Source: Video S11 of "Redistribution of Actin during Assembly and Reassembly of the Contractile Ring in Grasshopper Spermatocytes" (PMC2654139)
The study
The authors use a fine glass microneedle to rearrange the spindle in living, flattened spermatocytes of the grasshopper Melanopus femurrubrum in primary culture. They film or stain actin and microtubules to study how actin reaches the contractile ring.

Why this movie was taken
It repeats in grasshopper an experiment the group had done in silkworm spermatocytes. The spindle was collapsed with the needle (poles pushed together) and placed near one side of the cell cortex. Actin filaments were labelled by microinjecting Alexa 488-phalloidin (white; single fluorescence channel). Spindle-associated mitochondria autofluoresce in the same channel and appear as a pair of large bright patches, so not all bright signal is actin. The spindle and chromosomes are not labelled. One panel, one cell; 51 frames, stated to be 30 s apart (about 25 min if every frame is included). No clock, scale bar or labels are printed in the frames shown. The side on which the spindle lies, and whether the needle work was finished before the first frame, are not stated for the movie.

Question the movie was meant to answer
Does the distribution of labelled actin in the cell change over time after the spindle is repositioned, and if so, where and how?

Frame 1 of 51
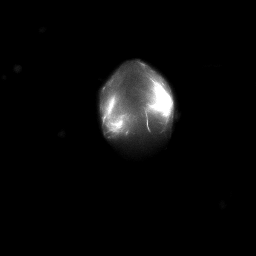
A grasshopper spermatocyte dividing in meiosis must build an actin-myosin ring at its cortex and pinch in two. The spindle normally sets where: its microtubules, especially the overlapping arrays between the separating chromosomes, signal to the cortex through regulators such as RhoA in other animal cells, and they may also help carry actin filaments there. Here the spindle has been collapsed and pushed toward one side, so the test is whether actin filaments follow the microtubules or assemble at a site set independently. Phalloidin reports filamentous actin only, and it also stabilises those filaments, which could slow their turnover.

At the start, the cell has no contractile ring or furrow; its outline is rounded and tapers at one end. Filamentous actin is already uneven: short bundles lie along the cortex, and a long, gently curved bundle runs from the larger bright mass toward the dim end of the cell, which holds few resolvable filaments. The two large masses on opposite flanks are probably mostly autofluorescent mitochondria flanking the spindle, although the fibrous texture of the smaller one suggests actin mixed in. The saturated larger mass could hide more. The spindle is unlabelled, so its position can only be guessed, and the dim end may be partly out of focus.

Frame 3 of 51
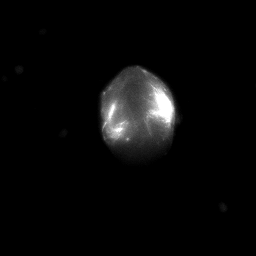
Over the first minute, the cell keeps its main actin arrangement and has formed no contractile ring or furrow. The long bundle beside the larger mass straightens within the first 30 s while it is still bright, as a flexible bundle would under tension from motors or cytoplasmic flow. It then shortens and fades in one 30-s step, just as material outside the cell begins to change sharpness. Tilting or slipping out of the focal plane is therefore the likeliest reason for its fading; disassembly is less likely, especially since phalloidin stabilises filaments. The rod-like bundle on the opposite flank becomes sharper over the same interval, which fits a small focus change.

The larger mass saturates less along its inner side and now shows fine strands there, so it too probably contains actin filaments as well as mitochondria. Loosening of a filament network, bleaching or refocusing could each reveal them. The main actin-rich regions keep their places on the two flanks. The whole cell has shifted past nearly stationary material outside it, carrying them with it, so that displacement is not actin transport within the cell.

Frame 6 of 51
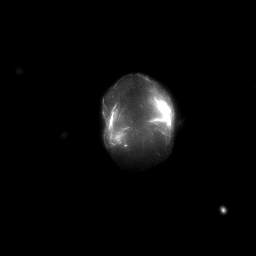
The cell's filamentous actin remains concentrated on the two flanks, with no contractile ring yet. Most of the apparent sharpening comes from a focus shift early in the interval: cortical bundles become crisp all at once, together with material outside the cell. They were therefore probably already there, and the long bundle's final disappearance in the same step cannot be read as disassembly.

Slower changes after that step are better evidence of movement. The inward-pointing actin on the larger mass goes from ragged to a straight, tapered bundle, and fine filaments fan out beneath it toward the dim end. Myosin or crosslinkers could be gathering filaments, or microtubules could be aligning them, but neither is labelled. On the opposite flank, the smaller mass resolves into a long rod with thinner strands beside it, so actin is clearly a substantial part of it. The cortex dips slightly beside this rod; whether this is an early furrow depends on its deepening.

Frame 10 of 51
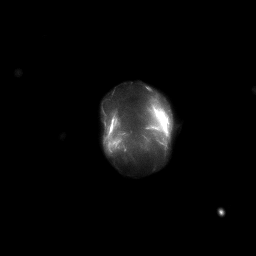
The cell keeps most of its filamentous actin on the two flanks over these two minutes, while the filaments within each region keep rearranging. The inward-pointing bundle on the larger mass holds its place relative to the cell but thins and bends into a shallow arc, so it is flexible or under changing tension. Beside it, a strand running to the cortex becomes distinct, and short filaments with a diffuse haze appear in the interior between the flanks. Actin could be moving or assembling there. The dim end's cortex also sharpens, but material outside the cell stays equally sharp, so flattening of that end into the focal plane is likelier than refocusing of the whole field. The tapered pole loses about a sixth of its signal while the dim pole stays level, a first hint that actin is shifting between the two ends.

On the opposite flank, the rod shortens and its neighbouring filaments form a looser mesh; tilting or filament release would both fit. A thin actin-lined loop rounds up beside the adjacent cortex, perhaps a small bleb or a vesicle's edge. The nearby dip does not clearly deepen, weakening its reading as an early furrow. The cell's drift carries both flanks together and is not internal transport.

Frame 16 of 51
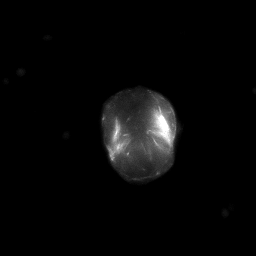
The cell's cortical actin is becoming redistributed from the tapered pole toward the opposite, once-dim end, and filaments now cross the cytoplasm between the flanks, but there is still no contractile ring. The tapered pole starts this interval about half again as bright as the dim pole and ends it about level, and cortical actin at the dim end gradually becomes a continuous arc. Most of this gain follows the focus step described next, while material outside the cell stays equally sharp, so actin probably accumulates there, though local flattening could add to it.

Midway, the cortical loop vanishes, the outline changes and filaments appear in one step as outside material also changes, so refocusing or a recording gap could account for those. One reappearing filament lies just where, relative to the cell, the first frames' long bundle lay, so that bundle may simply have left the focal plane.

Afterward, the interior filaments shift and alternately brighten and fade, so they are mobile or moving through the plane. The larger mass's inward bundle stays attached with a hooked tip, a filament beneath it straightens, and spikes become distinct at its far end. Myosin pulling, or transport along unlabelled microtubules, could do this. On the opposite flank, an actin cluster persists at the cortex. A slight dip below the larger mass is too shallow to call a furrow.

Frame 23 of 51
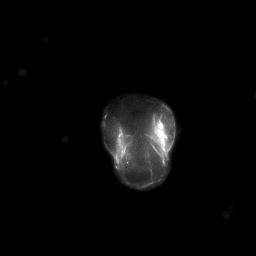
The cell has begun cytokinesis: its cortex now constricts on both flanks, narrowing the neck by about a seventh and setting off the once-dim end as a smaller, rounded lobe. The shallow dip below the larger mass deepens along with its opposite partner, so it was probably an early furrow. Myosin II contraction probably drives this, though myosin is unlabelled.

Labelled actin also continues to shift from one end of the cell to the other. The small lobe's pole brightens by about a quarter while the large lobe's pole dims by about a sixth; total signal barely falls and focus is steady, so uniform bleaching cannot explain the opposite changes. Cortical flow, carriage along microtubules or unequal assembly and disassembly could.

Actin was already at both furrow sites before they deepened, fitting local recruitment, but no continuous ring crosses the cell in this focal plane. The smaller mass changes from a bent rod and oblique cluster into a straighter array ending at the furrow. The larger mass loses saturation, and its tapered filaments extend through the other furrow into the small lobe. Contraction could pull these bundles into line, or microtubules could guide them. Allowing for drift, neither mass has moved wholesale. A long interior filament fades and returns, so its growth is uncertain.

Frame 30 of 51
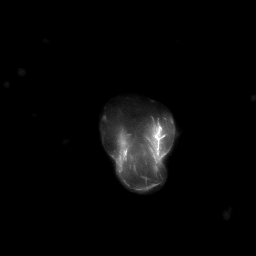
The cell continues cytokinesis, its neck narrowing by about a tenth over three and a half minutes. The furrow beside the larger mass cuts in to a sharp notch and advances about twice as far as its partner when both are measured from the large lobe's midline. Contraction may be stronger on that side, or cortical tension and attachment may differ; myosin is unlabelled.

The large lobe's pole loses about another third of its signal while the small lobe's pole gains about a tenth, with focus steady, so actin is still being cleared from one end and held at the other. In human cells, cortical actin is cleared near anaphase chromatin (PMC8490981); chromosomes are unlabelled here, so whether this is the same process is a guess.

Actin in the larger mass gradually resolves into a straight, branched bundle ending at the sharper furrow, with only faint strands continuing into the small lobe. Filaments could be bundling and coming under tension there, although bleaching of the surrounding haze would also expose them. The smaller mass becomes more diffuse, with short bright segments near its furrow.

In the small lobe, the long interior filament tilts over several frames, and short crossing filaments take its place near the distal cortex, where an actin arc sharpens. Furrow-driven flow, microtubules or local assembly could place them there.

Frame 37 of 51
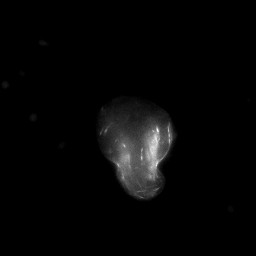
The cell keeps constricting at a similar pace: over about three and a half minutes both furrows sharpen, the neck narrows by about another tenth, and the small lobe bulges out beside the sharper notch. Measured from the large lobe's midline, the two sides now advance about equally. Thin cortical actin curves into both furrows with small bright points at their tips, as expected if actomyosin is contracting there, though no band of filaments crosses the neck in this plane. The actin imbalance between the two poles stops growing about midway, with the small lobe's pole now more than twice as bright as the large lobe's.

In the larger mass, the branched bundle first simplifies: a side branch separates toward the cortex while the main shaft stays straight. Severing, loss of crosslinks or tilting could do this. The shaft's later breakup into short rods and a diffuse column coincides with focus changes that also alter material outside the cell, so it is not secure evidence of disassembly.

Within the small lobe, filaments briefly align along the neck, while others lie parallel to the distal cortex. Furrow-driven flow or microtubules could orient them. The two diffuse columns draw closer together and reach through the neck; they are probably largely mitochondria, perhaps held along spindle microtubules and squeezed inward by the furrows.

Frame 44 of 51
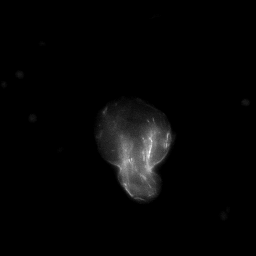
The cell continues cytokinesis, pulling its neck about a tenth narrower. The notch beside the larger mass remains the sharper one, but it hardly advances relative to the large lobe; its partner now does most of the ingression, while the whole cell shifts sideways. The narrowing runs fairly evenly through the interval apart from a brief disturbance by another focus change. Actomyosin contraction is the likely driver, perhaps now resisted by the spindle and mitochondria packed through the neck.

A bright, hook-tipped bundle in the larger mass reappears pointing at the sharper furrow and then hardly moves for over a minute. This supports reading the earlier breakup as a focus effect, and suggests a crosslinked or anchored bundle. The smaller mass's short rods near the neck instead change from frame to frame.

In the small lobe, the crossing filaments give way to an oblique strand leading from the sharper furrow and a bundle along the opposite cortex. Flow or microtubules could reorient filaments this way, but the focus change hides the transition. No complete actin band crosses the neck in this plane.

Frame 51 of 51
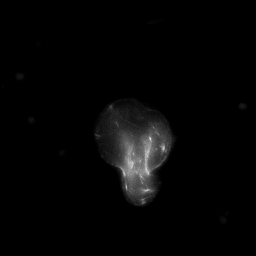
The cell is still in cytokinesis when the movie ends. Over about three and a half minutes its neck narrows by roughly another tenth, mostly from the side of the smaller mass, but stays open with both probable mitochondrial columns, now closer together, running into it. Actomyosin contraction is the likely cause. The small lobe also narrows without lengthening, and its dim bulge beside the sharper notch shrinks in the last minute. Cortical tension could retract it, or it could leave the focal plane.

The larger mass's hook-tipped bundle smooths into a slender strand with a bright tip, its base still at the sharper furrow, so it is probably anchored there. Nearby cortical filaments give way to a compact cluster just inside the cortex.

In the small lobe, the long side bundle shortens while a transverse bundle appears and persists for at least two minutes; the distal arc becomes short clusters. Flow, microtubules or local assembly could do this.

Overall, labelled actin redistributed from one end of the cell to the other: the large lobe's pole lost about two-thirds of its signal while the once-dim end, now the small lobe's pole, roughly doubled, and actin also marks the furrows. Without spindle or myosin labels, the movie cannot show whether microtubules carried it.

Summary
In dividing animal cells, spindle microtubules generally help position an actin-myosin ring, which pinches the cell in two. At 0 min this spermatocyte had no furrow; its filamentous actin lay mainly in the two flanks, mixed with probable mitochondrial autofluorescence, and its tapered pole was about twice as bright as the opposite, dim end. Over the first 7.5 min, bundles within each flank bent and aligned, and cortical actin at the two poles became about equal.

By 11 min (frame 23) the cortex was constricting on both flanks, beside actin that was already there, and set off the once-dim end as a smaller lobe. By about 15 min the small lobe's pole was more than twice as bright as the large lobe's, and this imbalance then held. By 18 min cortical actin curved into both furrows and short filaments crossed the small lobe. By 25 min the neck was about two-thirds of its 11-min width, half the width of the large lobe, but still open. Myosin contraction probably drove this, with microtubules, cytoplasmic flow or local assembly possibly moving the actin.

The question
Yes, the distribution changed. Labelled actin shifted from one pole to the other: the tapered pole, later the large lobe's, lost about two-thirds of its signal while the once-dim pole roughly doubled, although total signal fell by two-fifths (frames 1 to 51). Most of the dim pole's gain came between frames 13 and 30, when focus on material outside the cell was steady, so neither bleaching nor refocusing explains it; local changes in cell thickness could contribute. Actin also became aligned in bundles ending at the furrows (frame 23) and in cortical arcs at both notches (frame 37). The flank arrays converged as the neck constricted, so cell shape accounts for part of that change.

The movie cannot show that the repositioned spindle caused this: there is no spindle label or pre-manipulation record. In another cell of the study, with a folded spindle filmed by polarization microscopy (Video S2), the furrow likewise cut off a small lobe holding the far end of the microtubule bundle, and the chromosomes stayed in the large lobe. If this cell is arranged the same way, actin moved away from the chromosomes and toward the distal ends of the microtubules; that is an inference.

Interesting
1. Actin leaves one pole as it gathers at the other (clear from frame 13, level by about frame 17, steady after about frame 31). I am confident of the shift, not of its cause. Carriage along microtubules, cortical flow, or clearance near chromatin, as in human cells (PMC8490981), would each fit. Imaging tubulin, chromosomes and speckled actin together, with and without nocodazole, would separate them.

2. A bundle in the larger mass keeps its base at the sharper furrow while its shape changes (frames 44–51). It could be anchored there and feed filaments to the cortex or carry tension. I am moderately confident of the attachment, but not of its function. Laser cutting, looking for recoil and slowed ingression, would test tension; photoactivated actin would test supply.

3. The two furrows look unequal, with a sharp notch beside the larger mass where the small lobe bulges. Measured from the large lobe, that side leads only around frames 23–30, and the other side does most of the later ingression (frames 37–51). A one-sided notch also appears in a cell of the study with no spindle collapse described (Video S5), so a displaced spindle need not be the cause. Imaging myosin II while varying spindle position would test it.

